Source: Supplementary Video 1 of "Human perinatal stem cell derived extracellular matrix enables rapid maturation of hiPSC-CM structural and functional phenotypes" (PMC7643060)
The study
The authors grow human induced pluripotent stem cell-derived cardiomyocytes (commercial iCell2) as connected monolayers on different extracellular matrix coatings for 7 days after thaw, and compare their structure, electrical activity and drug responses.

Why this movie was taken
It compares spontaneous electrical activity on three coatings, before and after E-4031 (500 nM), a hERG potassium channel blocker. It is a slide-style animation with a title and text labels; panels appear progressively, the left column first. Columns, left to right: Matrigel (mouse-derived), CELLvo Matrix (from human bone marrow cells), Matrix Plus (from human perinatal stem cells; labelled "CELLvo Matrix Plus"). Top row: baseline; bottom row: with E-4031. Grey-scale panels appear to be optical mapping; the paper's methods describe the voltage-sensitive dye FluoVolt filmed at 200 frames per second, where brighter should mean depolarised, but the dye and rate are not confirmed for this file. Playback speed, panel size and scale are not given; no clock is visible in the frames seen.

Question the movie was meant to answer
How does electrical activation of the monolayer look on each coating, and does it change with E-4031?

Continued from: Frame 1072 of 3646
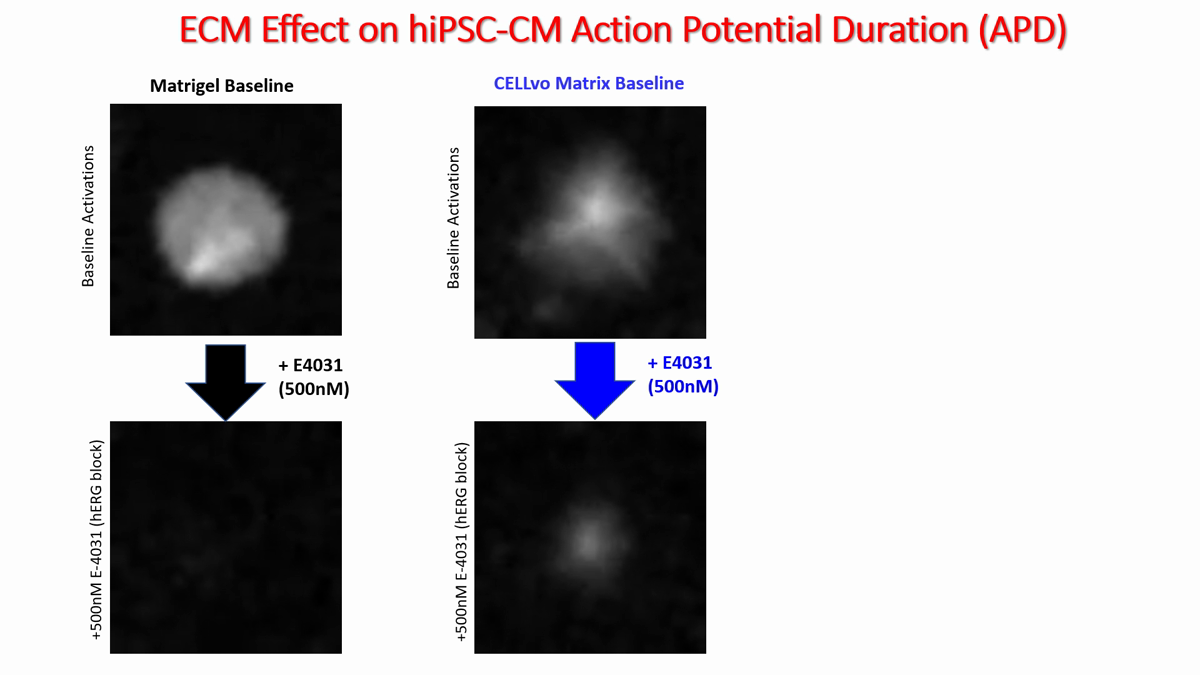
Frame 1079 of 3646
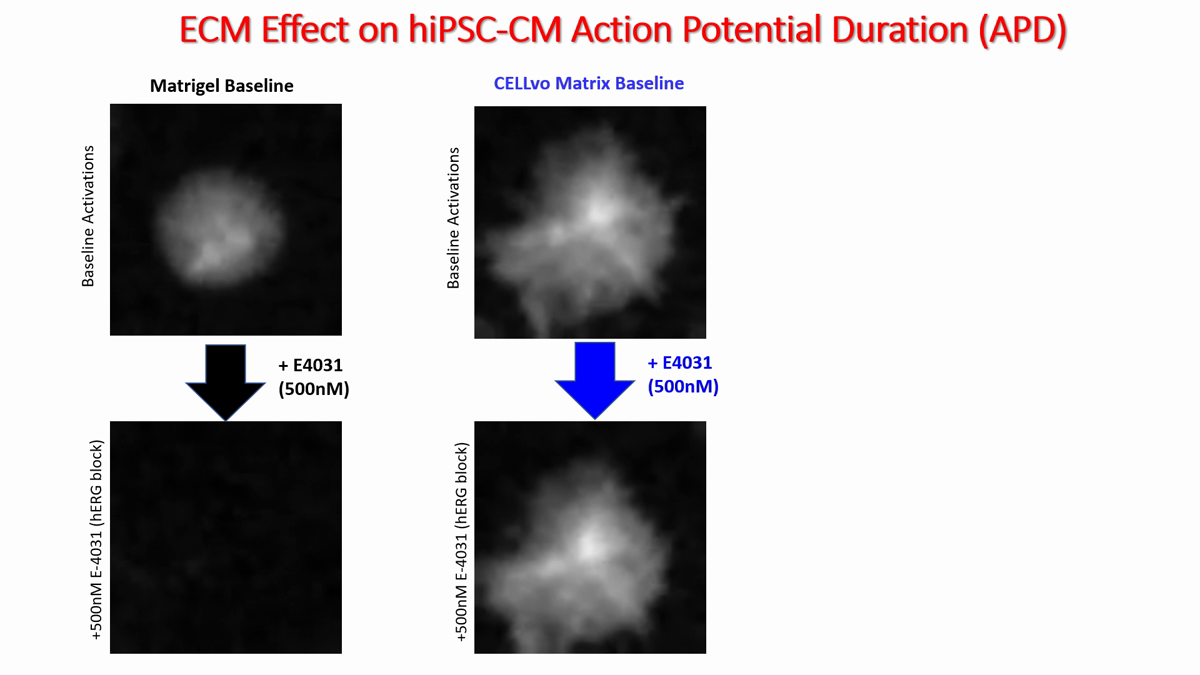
The E-4031-treated CELLvo monolayer launches a beat from its centre. Depolarisation expands within a few frames from that compact spot to most of the sheet, so blocking hERG leaves rapid spread intact, as expected if inward currents and gap junctions carry the wave. Its ragged outline and bright centre closely match the untreated sheet, suggesting the same culture with the same pacemaker region. More cells or dye at the centre could exaggerate this apparent origin, although central cells are also ahead relative to their own peak.

The untreated CELLvo wave is still reaching outer cells. The detached peripheral patch now lies beside newly depolarised cells, as expected if an uneven wavefront had reached it early.

The untreated Matrigel cells already dim across the disc as repolarisation starts, while their treated counterparts rest. Whether E-4031 prolongs the CELLvo beat depends on its recovery, not yet seen.

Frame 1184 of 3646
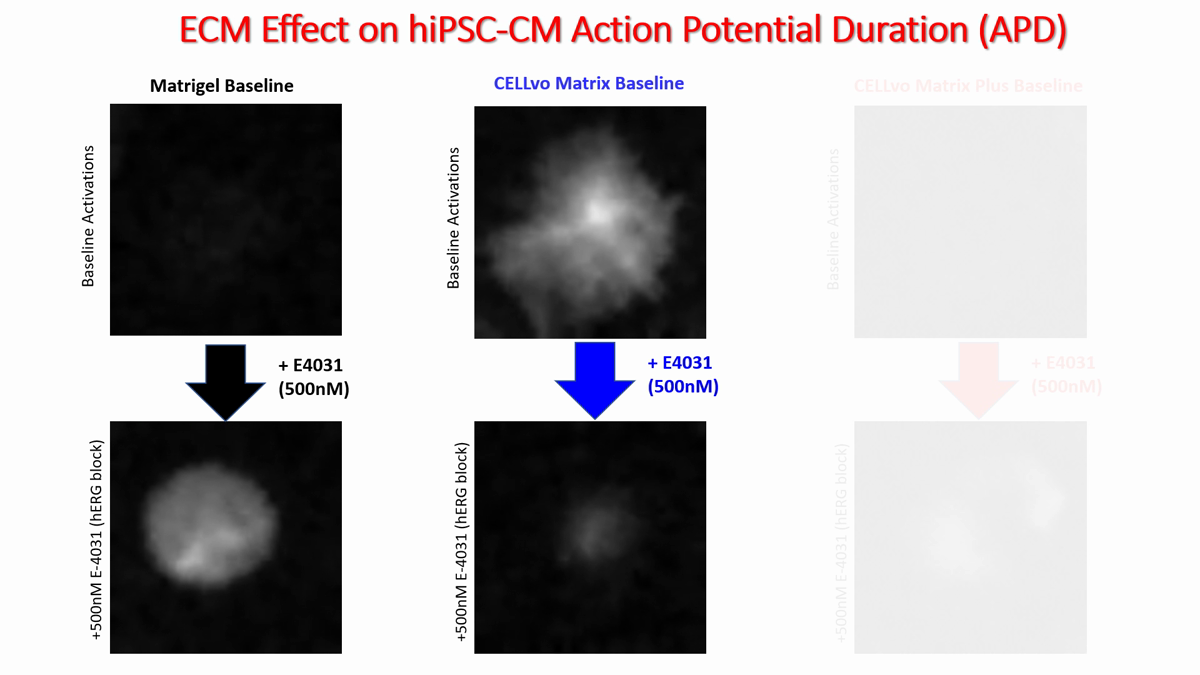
The E-4031-treated CELLvo cells take far longer to repolarise than their untreated counterparts, the first clear comparison on this matrix. Both sheets were depolarised together at the start, yet the untreated one is at rest within about 25 frames, stays there, and is firing again by the current frame, while treated central cells are still not fully recovered from that single beat about 100 frames later. If playback speeds match, this strongly supports prolongation: without IKr, remaining currents such as IKs probably oppose the plateau calcium current only slowly.

The treated sheet fades gradually, then recovers from periphery to centre, as at baseline. hERG block thus appears to stretch the existing gradient rather than reverse it, unlike on Matrigel, where the last cells to recover are central at baseline but lie at one edge with the drug. No re-firing accompanies this recovery.

The treated Matrigel cells fire again and hold a plateau, while their untreated neighbours may be drifting toward threshold. Matrix Plus cultures are just fading in; in the treated sheet a broad depolarised patch and a bright tip are joined by a faint arc, which hints at uneven activation or recovery but cannot yet be interpreted.

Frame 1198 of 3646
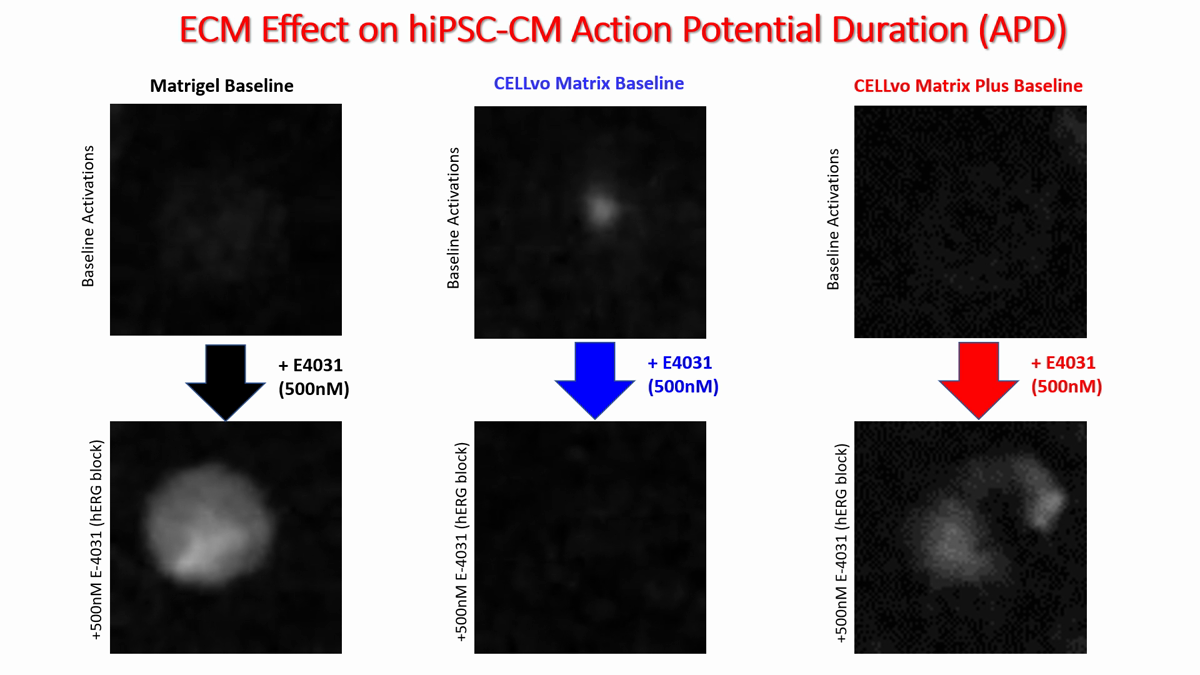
The E-4031-treated Matrix Plus sheet now clearly shows depolarised cells in a hooked band that curves around a darker core, a faint arc joining a broad patch to a bright tip. A wave circling back into recovered tissue (re-entry) could look like this, and prolonged, uneven recovery after hERG block can favour it. So could a curved front around slow or unexcitable cells, or patchy repolarisation. The shape holds as the panel fades in, apparently a still image, so rotation is not shown. The untreated Matrix Plus cells look near rest.

On CELLvo Matrix, the untreated cells repolarise from periphery to centre, leaving a small central spot, while the treated cells finally reach rest. The treated Matrigel cells hold their plateau, dimming slightly opposite the slow edge. A faint glow builds across their untreated counterparts, again fitting slow pacemaker depolarisation.

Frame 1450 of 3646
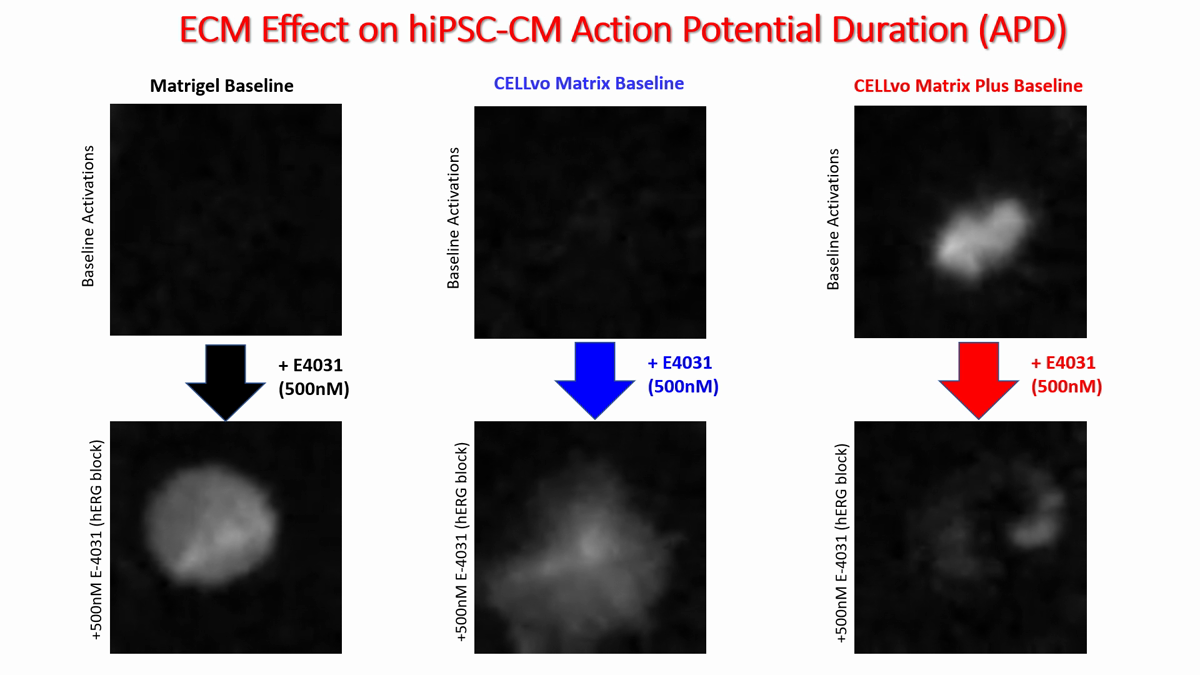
The untreated Matrix Plus monolayer fires two whole-sheet beats, both starting at the same margin. A faint glow confined to the oval builds up, a small group at that margin depolarises, and within a few frames every cell is on a plateau. Recovery then shrinks to an elongated central band, the stage reached in the current frame. The treated recording has just begun: its broad patch fades while the hook's tip persists and curls slightly further, consistent with a moving wave, so re-entry is plausible but unproven.

On CELLvo Matrix, the treated sheet fires two beats about 165 frames apart, against about 104 for the untreated sheet, as if prolonged depolarisation delays the pacemaker. The firing site is not fixed: the second treated beat starts in a side arm rather than at the centre, as do two untreated ones. The untreated cells still recover last at the centre after these side-arm beats.

The treated Matrigel cells finish one beat at the slow edge, rest, fire again and are re-excited across their recovered half. These images reproduce the earlier sequence about 600 frames before, so they are a replay of one re-excitation, not a second example.

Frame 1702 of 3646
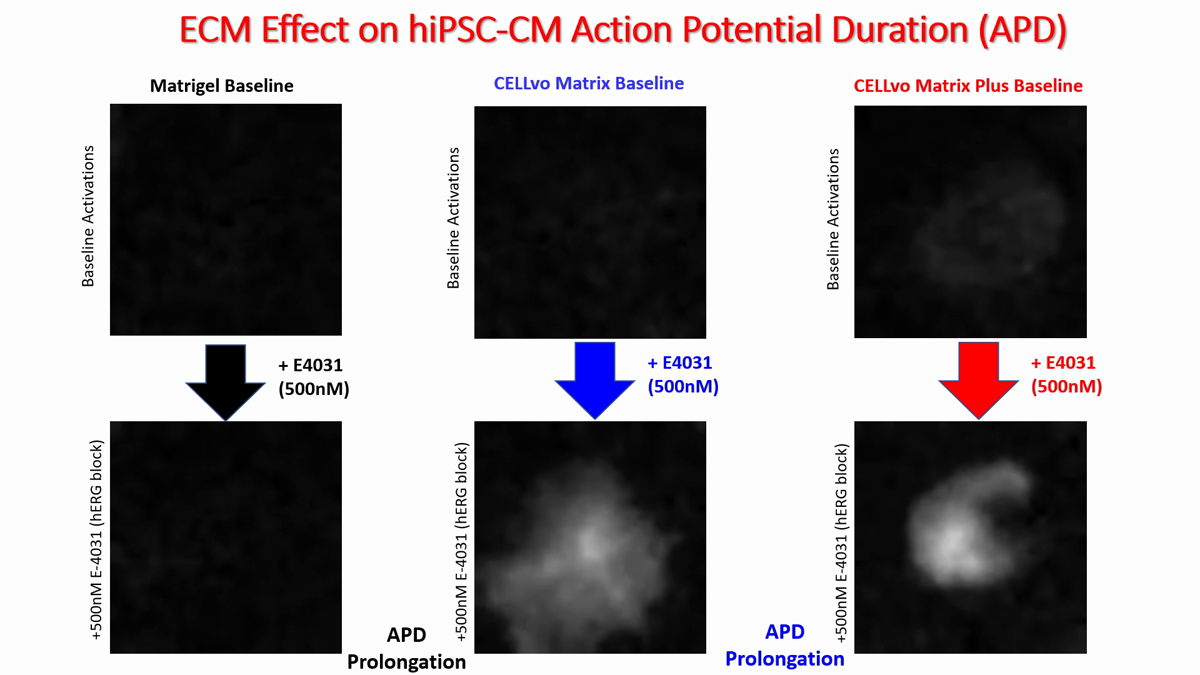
The E-4031-treated Matrix Plus cells now show probable re-entry, one impulse circling back to re-excite cells that have recovered. From the side of the core next to the hook's tip, excitation grows into the broad patch, runs along the arc to the tip, and curls round the core to where it began, while the patch repolarises behind it. This cycle repeats every 56 frames, about two and a half times as often as the untreated sheet beats, and some cells are depolarised at every moment. Uneven prolongation after hERG block may have let a wave fail one way and return another. The core brightens only weakly here, but it is probably not dead tissue, because untreated cells fill the whole oval when they fire. Patch cells stay depolarised for about 38 frames each turn, against about 25 in an untreated beat, so their action potentials also seem prolonged.

Untreated Matrix Plus cells fire from their usual margin and rest.

One treated CELLvo beat, starting in the side arm, and one treated Matrigel beat end abruptly in each recording's opening image. Both recordings have restarted, so these short recoveries are not physiology. The new "APD Prolongation" labels give the authors' conclusion for Matrigel and CELLvo.

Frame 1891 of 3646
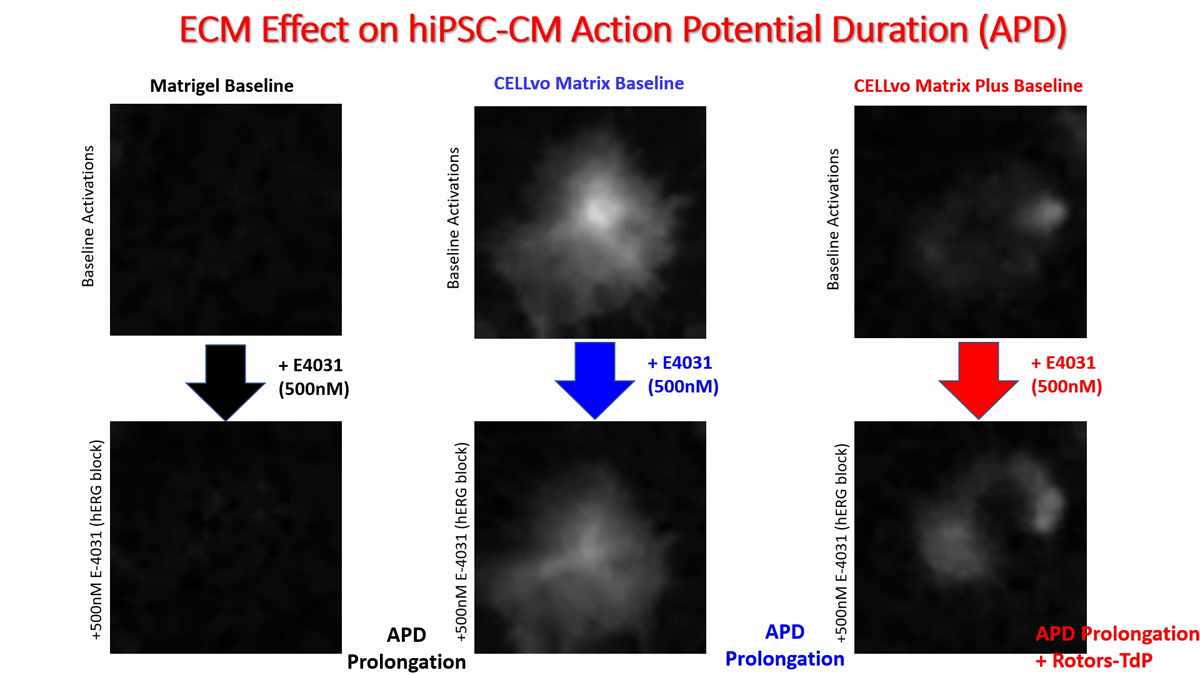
The E-4031-treated Matrix Plus cells sustain their circulating activity, making three more turns at the same 56-frame interval and in the same direction, from the broad patch along the arc to the tip and back around a darker core. The whole sheet never rests, whereas both other treated sheets do. The recording has not restarted since it began to play, so these are further turns rather than replays. Such regularity strengthens re-entry: the wavefront keeps meeting cells that have just recovered. The new "Rotors-TdP" label is the authors' interpretation; torsades de pointes is a whole-heart ECG rhythm, for which this sheet is a model.

Untreated Matrix Plus cells fire as one sheet, recover last in an elongated central band, rest, then brighten at the usual margin above a faint general glow. The new beat is probably starting there, so even at baseline a sheet has distinct firing and recovery sites. That recording has restarted, so this is not an independent example.

Treated Matrigel and CELLvo cells each stay depolarised longer than a complete untreated beat, then rest without re-firing. That supports prolongation without sustained re-entry on those matrices, if playback speeds match, although both are now replays.

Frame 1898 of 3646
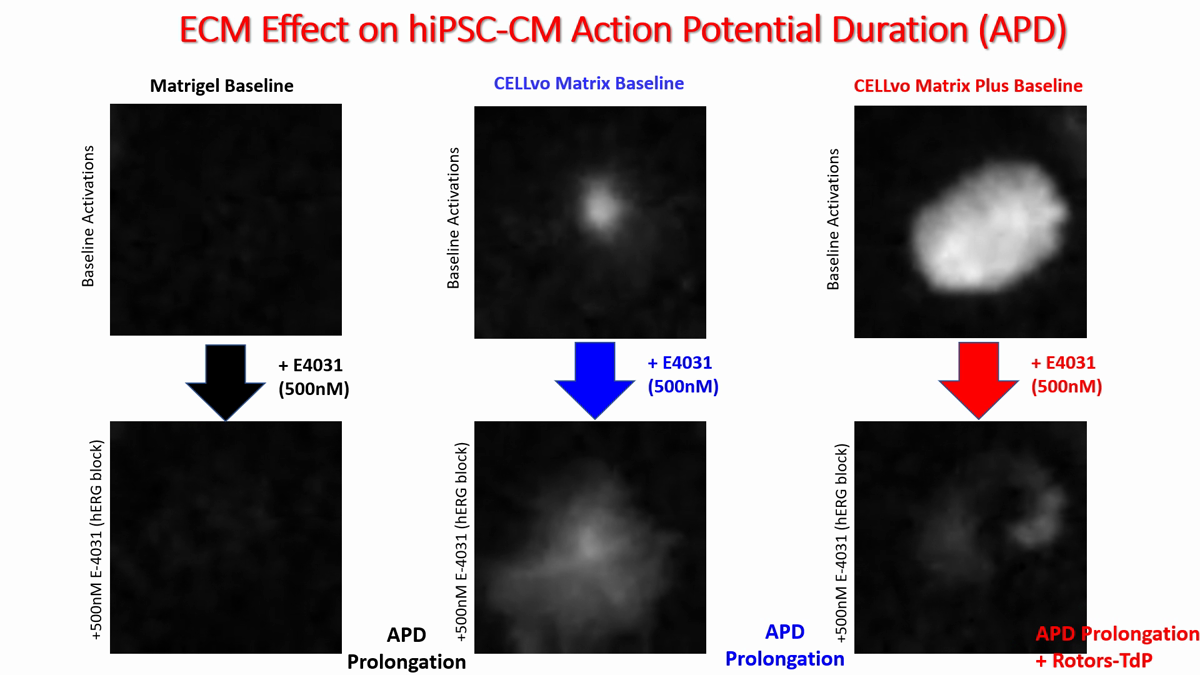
The untreated Matrix Plus monolayer completes the activation that was just beginning: depolarised cells at one margin are followed, within a few frames, by the whole oval. The margin was therefore the start of the beat, probably a local pacemaker recruiting well-coupled neighbours. The sheet then holds a nearly uniform plateau.

In the E-4031-treated sheet, closely spaced frames show the broad patch fading most, the arc dimming, and the hook's tip persisting and curling slightly further around the dark core. The tip is the leading end of the wave and the patch its recovering tail, in keeping with the patch-arc-tip direction of the earlier turns. The tip dims as it rounds the core, perhaps because it is entering tissue that has barely recovered, or because fewer cells lie there.

Untreated CELLvo cells repolarise until only the centre remains depolarised, while treated cells barely dim, as expected if losing IKr slows repolarisation. Both Matrigel sheets rest.

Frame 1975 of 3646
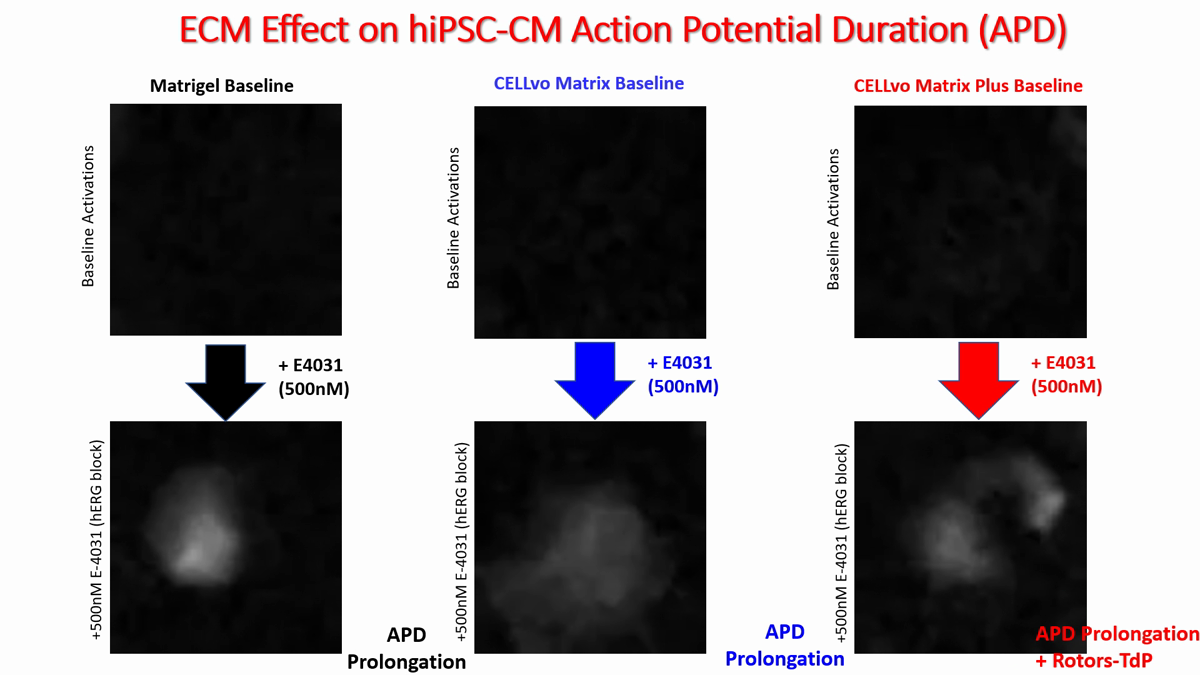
The E-4031-treated Matrix Plus cells complete another rotation. Excitation leaves the hook's tip, curls round the core to its opposite side, grows into the broad patch, then travels through the arc back to the tip while the patch repolarises behind it, and a further turn begins in the patch. The turn takes the same 56 frames as before, the ninth such cycle without a pause. That regularity strengthens re-entry: each region recovers just in time to be excited again, around a core that is only weakly depolarised.

The untreated Matrix Plus sheet shows no such path, recovering to a central band and then resting within part of that cycle.

The treated CELLvo cells recover slowly to their centre and almost reach rest, and the treated Matrigel cells fire and hold a plateau. In the current frame, however, all six panels abruptly return to their opening images, so playback has been reset. The apparent CELLvo re-excitation, sudden Matrigel recovery and jump of the rotor should therefore not be read as physiology.

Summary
These human cardiomyocytes pace themselves and pass each impulse to neighbours, presumably through gap junctions. Potassium currents then return them to rest, and E-4031 removes the hERG component. Times are frame numbers, as there is no clock. Each panel replays its recording about every 602 frames, and all six are frozen on their opening images from 1975 to the end.

Untreated Matrigel cells fire about every 148 frames, from just off centre to the rim, and recover last at the centre (155–183, 309–337). Untreated CELLvo cells fire about every 104 frames, from the centre (869, 1072) or a side arm (1275, 1380), and recover last at the centre. Untreated Matrix Plus cells fire about every 140 frames from one margin and recover last in a central band (1289–1317, 1429–1450).

With E-4031, Matrigel cells recover last at one edge, and once the recovered half is re-excited before the beat ends (829–843); 1429–1443 replays that event. CELLvo cells fade slowly toward the centre (1079–1191). On Matrix Plus a wave circles a dark core every 56 frames, nine times without a pause or replay (1443–1968), probably re-entry.

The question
The movie answers largely. Baseline activation is organised and self-terminating on all three coatings. E-4031 lengthens whole-sheet depolarisation from about 25 to 84 frames on Matrigel (548–646) and from about 24 to 99–109 on CELLvo (1072–1191), measured at one fifth of peak. Paired panels have equal replay lengths, which supports equal playback speed. Short treated beats at 1037, 1569 and 1645 are cut by replay and are not fast recoveries. On Matrix Plus the drug changes the pattern itself: single whole-sheet beats give way to a circulating wave about 2.5 times as frequent, in which patch cells stay depolarised for about 38 frames against 25 at baseline. That agrees with the authors' "APD Prolongation + Rotors-TdP" label, though torsades itself is a whole-heart rhythm. One sheet per condition, without scale or clock, cannot show that the matrix causes these differences, nor how often rotors occur.

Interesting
1. The rotor's dark core is probably excitable tissue, since untreated cells fill the whole oval when they fire (1436, 1898), yet it stays only weakly depolarised while every phase of the cycle surrounds it. It may be held down by the curved wave, or have become refractory. Moderately sure, if both panels show the same culture. Pacing across the core and drug washout would test this.

2. On CELLvo Matrix the late-recovering site stays central even when the beat starts in a side arm (untreated 1275–1303; treated 1401–1527). Late recovery therefore belongs to the central cells rather than to the order of firing, perhaps through weaker repolarising reserve. Fairly sure of the pattern, unsure of the cause, because thickness, dye or contraction could exaggerate it. Ratiometric imaging with contraction blocked and regional patch clamp would separate these.

3. On Matrigel, E-4031 moves the last-recovering site from the centre to one edge, and the single early re-excitation starts at the border of that slow region while the edge itself shows no new rise (829–843). Current from late cells may have re-excited recovered neighbours. One event, so low to moderate confidence; E-4031 is known to cause early afterdepolarisations in such cells (PMC3396384), and microelectrodes on both sides of the border would distinguish the two.

4. A faint glow precedes upstrokes, confined to the cells while the surround stays flat (344–455, 1324–1422), which fits slow pacemaker depolarisation better than drifting illumination. Moderate confidence, as movement or signal processing could mimic it. Microelectrode recording with ivabradine would test this.

